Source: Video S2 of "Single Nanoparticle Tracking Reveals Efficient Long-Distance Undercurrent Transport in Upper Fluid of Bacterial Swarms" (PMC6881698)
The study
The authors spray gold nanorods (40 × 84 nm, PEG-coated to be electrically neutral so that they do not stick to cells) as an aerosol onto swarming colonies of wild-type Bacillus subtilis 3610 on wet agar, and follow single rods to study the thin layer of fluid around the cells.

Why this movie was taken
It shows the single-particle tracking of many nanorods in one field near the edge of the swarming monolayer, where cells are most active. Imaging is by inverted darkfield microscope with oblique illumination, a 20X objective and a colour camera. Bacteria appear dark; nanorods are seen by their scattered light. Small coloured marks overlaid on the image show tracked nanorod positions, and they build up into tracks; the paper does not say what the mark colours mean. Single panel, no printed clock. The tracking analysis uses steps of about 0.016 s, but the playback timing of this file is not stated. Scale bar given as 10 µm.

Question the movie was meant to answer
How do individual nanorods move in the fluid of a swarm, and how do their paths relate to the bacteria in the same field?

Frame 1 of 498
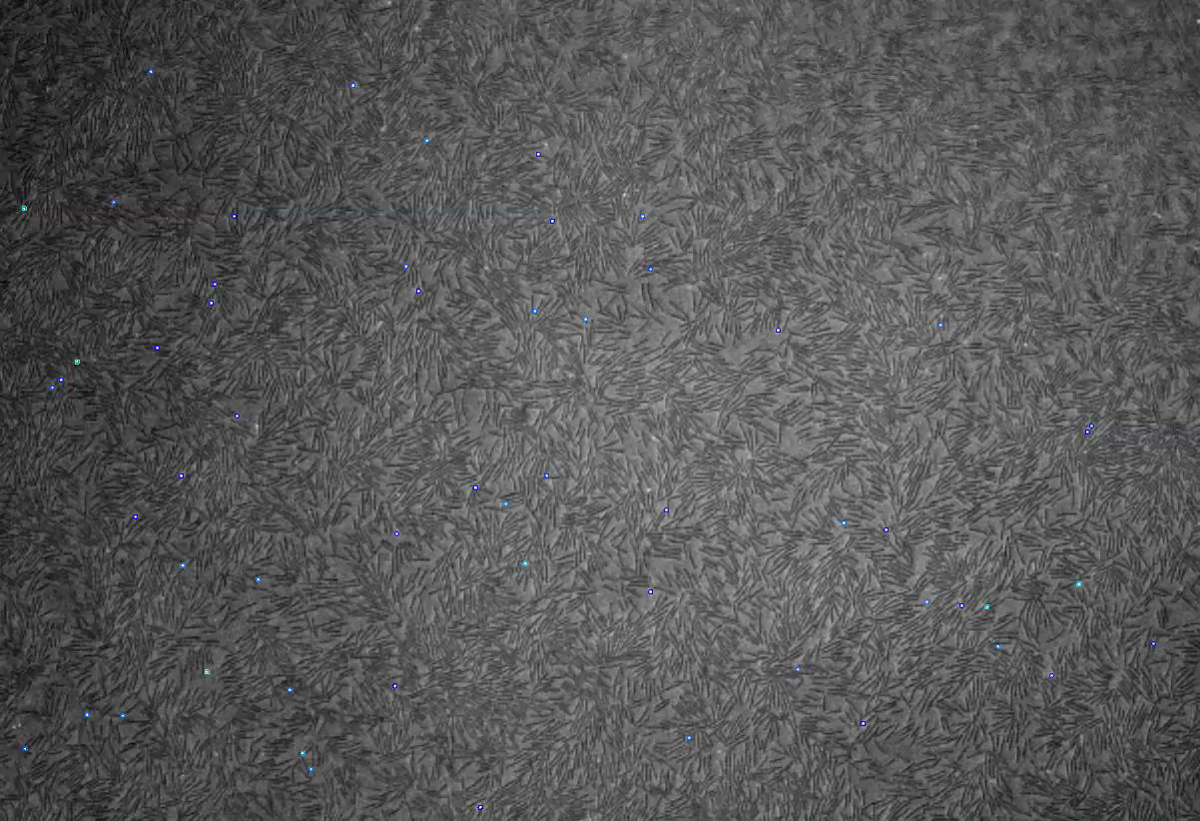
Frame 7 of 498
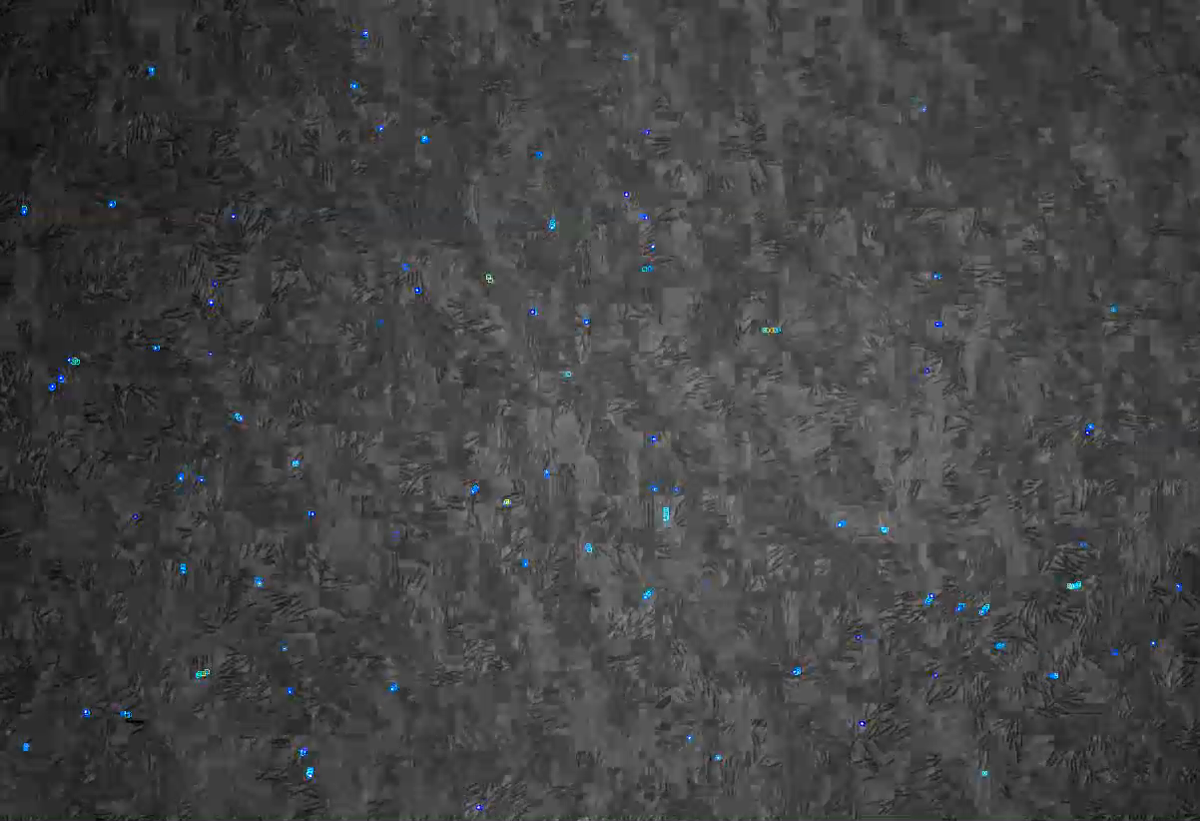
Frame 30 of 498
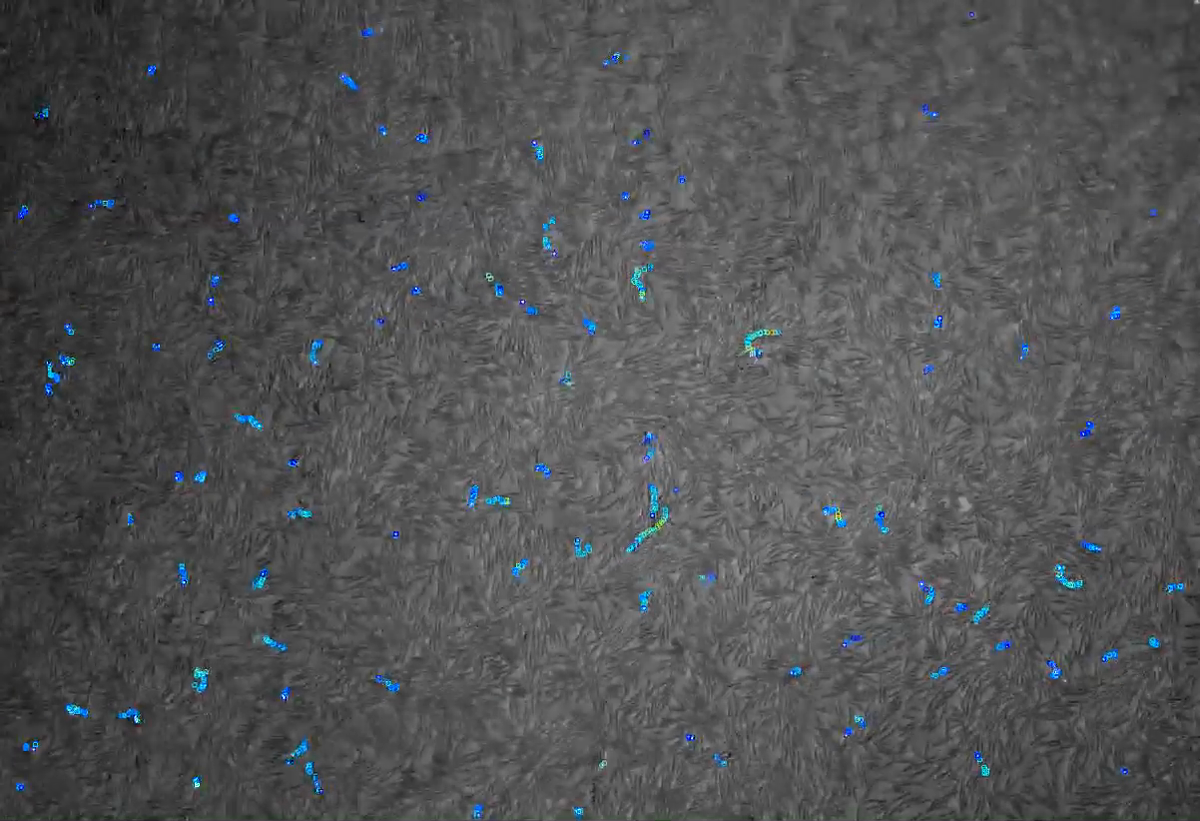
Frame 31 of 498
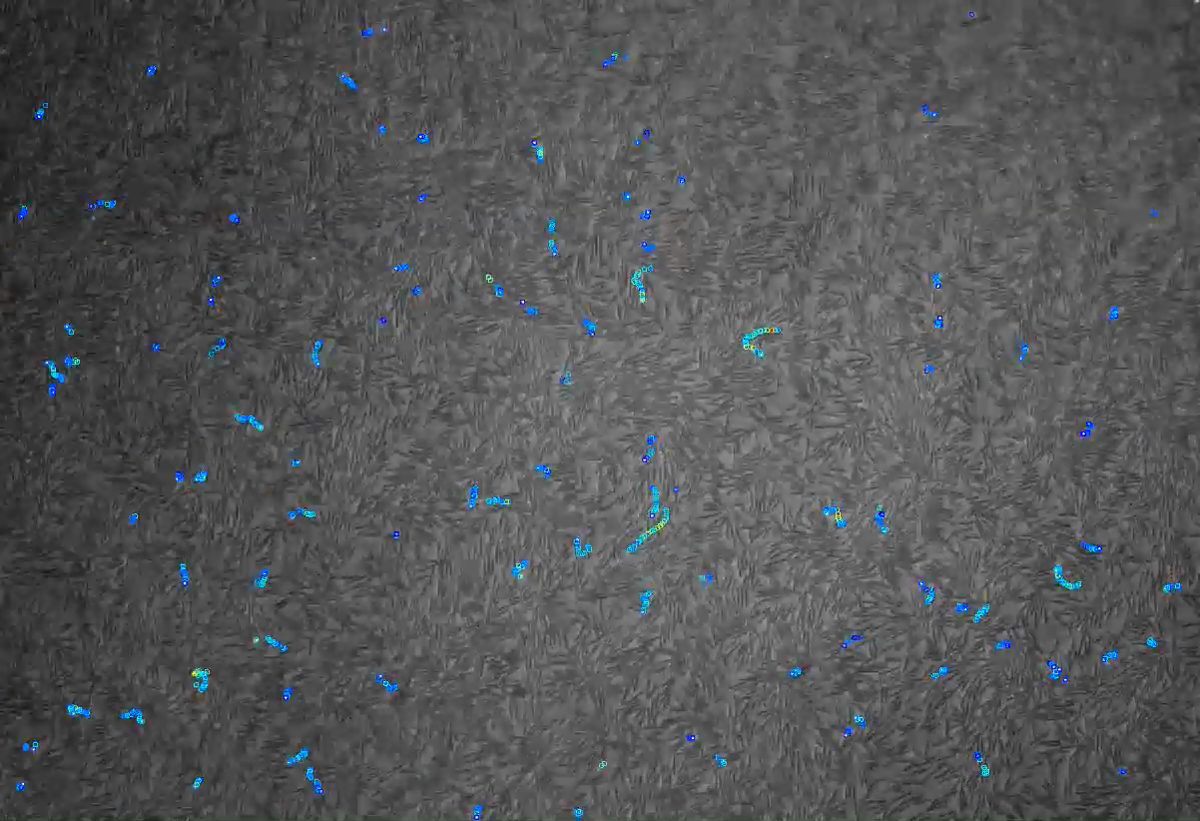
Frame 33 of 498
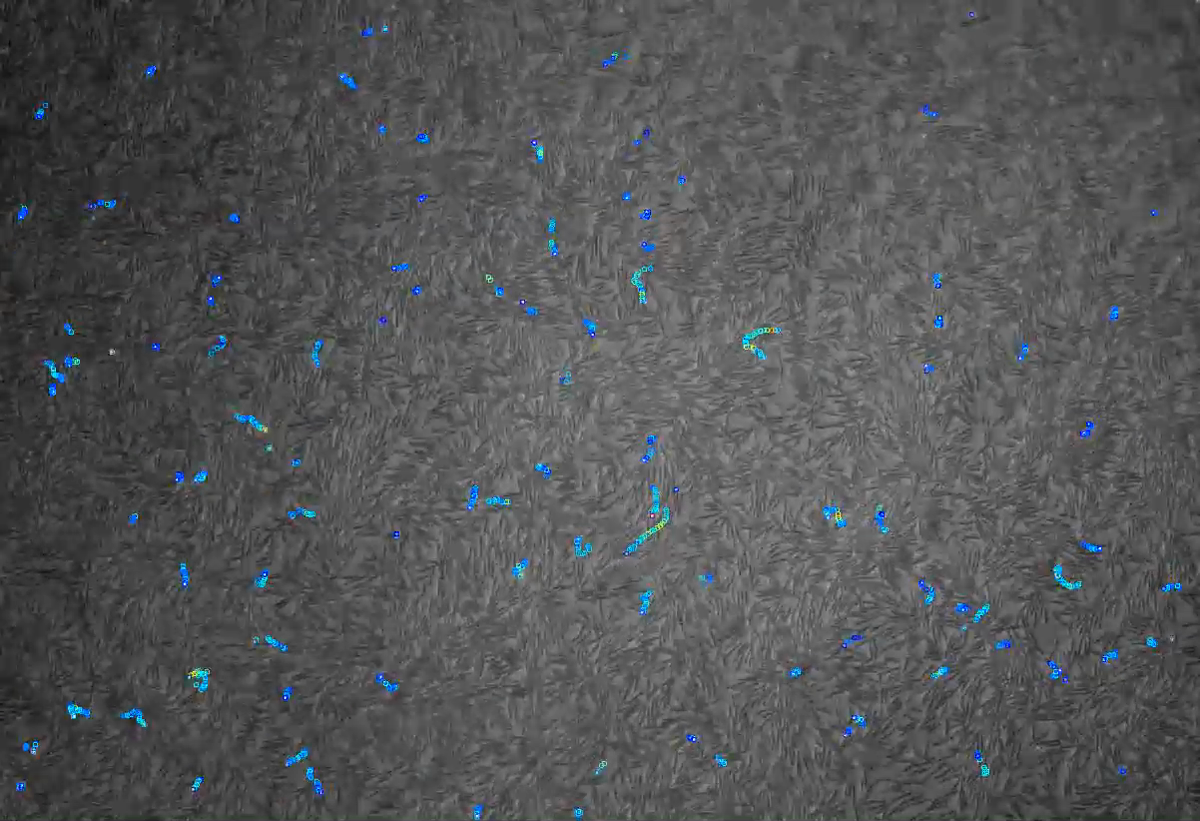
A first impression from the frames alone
Rods follow cells next to them but lose the relation within about one and a half cell lengths. Measured in the notes: rod velocity correlates with adjacent cells (about 0.6, against about 0.2 for mismatched times), still about 0.5 just under one cell length away, and not at about one and a half. Established knowledge: crowded swimmers usually move coherently over rafts of several cells, so advection by raft-scale flow should give a longer range. Inference: the driving flow may be strongly screened by the nearby agar and air surface, or the rods sit among the cells and are pushed almost by contact. The range may also be limited by how far cells themselves are correlated here.

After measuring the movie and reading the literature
Nanorods match cell motion only across a swirl
In one swarm recording, tiny gold rods moved with the bacteria near them, and this match faded with distance about as fast as the match between the bacteria themselves, so nothing shows an extra cut-off or contact pushing.

The first reader saw that gold rods move with the cells beside them and lose that relation within about one and a half cell lengths, and suggested strongly screened flow or pushing almost by contact.

Limits first. Everything rests on one recording and 47 mobile tracks. No other movie gave an independent repeat, and film thickness and rod height could not be varied, so the cause is inferred.

I used the unmarked companion movie, which is the same recording: it registers patch by patch and runs in step at two main frames per companion frame. It is squashed vertically by about 1.2, judged from cell lengths, and was corrected. Rods were tracked and masked out before measuring cell motion; a known shift was recovered.

The fall with distance is real. Rod-cell correlation is 0.47 next to the rod, 0.24 just under one cell length and 0.05 at 1.5-1.75. It decays towards zero when times are mismatched by 40 or more frames. My values are lower than the first reader's.

The interpretation fails the test the reader set. Cells lose their relation to other cells as fast: e-fold 1.18 cell lengths, against 1.19 for rod-cell, with a ratio of 0.57-0.61 from 0.25 to 1.5 cell lengths. So rods show no extra cut-off and no excess at contact, although the closest bin is a weak test. They look like passive tracers of a flow whose own coherence is short.

Averaging over directions makes the range look shorter still. Along the line joining rod and point, correlation is 0.18 at 1.5-1.75 cell lengths; across it, correlation is about -0.1. Cell-cell motion has the same pattern. Small swirls with return flow at the sides would produce this; that reading is inference.

Some results go against a simple account. Most rod motion is not predicted by the measured cell flow. Rods are faster than that flow, and light smoothing predicts them slightly better. Rod-rod correlation stays near 0.15 at two to three cell lengths, where cell-cell is about zero, but from only 36-47 track pairs and about two standard errors. Stuck spheres in another movie gave 0.15 with nearby cells, in footage too poor to compare.

The source paper already states that swirling collective flow carries the rods and shows examples; I found no correlation against distance in what I read, with Figs 3 and 4 known only by legend. Tracers in vortical flow over B. subtilis swarms are also known. What is left is a number attached to a known picture: ordinary and mostly explained.

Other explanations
1. Agar and air screening shortens rods' response below the cells' coherence. Against: ranges equal within error. Not excluded: the same surfaces may set the cells' own swirl size. About 5%.

2. Pushing almost by contact. It predicts a peak at the closest bin and a ratio falling with distance. The ratio is flat to 1.5 L, and lower (0.47) in the closest bin, though that bin contains PIV self-correlation, so it is weak evidence. The paper measures a height gap of about 2 um. Occasional contacts not excluded. About 5%.

3. Artefact of compression, PIV or rod pixels. Against: rods masked, known shift recovered, relation lost at mismatched times. Noise surely lowers absolute values. About 5%.

4. Rods share motion further than cells do (fluid above averages the cell flow). For: rod-rod 0.33 at 0.5-1 L, 0.15 at 2-3 L; 40- and 80-frame shift controls at 2-3 L lie between -0.09 and 0.03. Against: only 36-47 track pairs there, and an 80-frame control still gives 0.32 +-0.13 in the nearest bin, showing how unreliable few pairs are; rod-cell range is no longer than cell-cell. About 10%.

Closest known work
PMC6881698 (opened; source, nearest): same rods and swarm, advection by collective swirls already stated. What is left as new is only the number: rod-cell and cell-cell ranges compared, with direction.
PMC4613199 (opened passages): beads and PIV in fluid over a B. subtilis swarm, microscale vortices; beads about 15 um above cells. No bead-cell correlation against distance in the passages read.
Not opened, search text only: PMC8112864, PMC3869797 (monolayers in correlated whirls and jets), PMC11509676 (far-field versus near-contact drive of colloids in quasi-2D bacteria, different species). No claim is made on their numbers.

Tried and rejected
- PIV on the main movie: marks and compression cover the cells (irregular frame differences); companion used.
- Uniform-scale registration: poor; replaced by anisotropic.
- Averaging over 1, 3, 5, 9 frames: near correlation 0.30 to 0.51, same shape of fall.
- Extra shortening of rod-cell below cell-cell: none found.
- Longer rod-rod range: suggestive only.
- mmc5: sphere-cell correlation 0.15, 591 samples, mostly stuck spheres; cell-cell already 0.08 at 0.5-1 L, so low contrast, small frame and small PIV windows make it unusable as a repeat or a clean control.

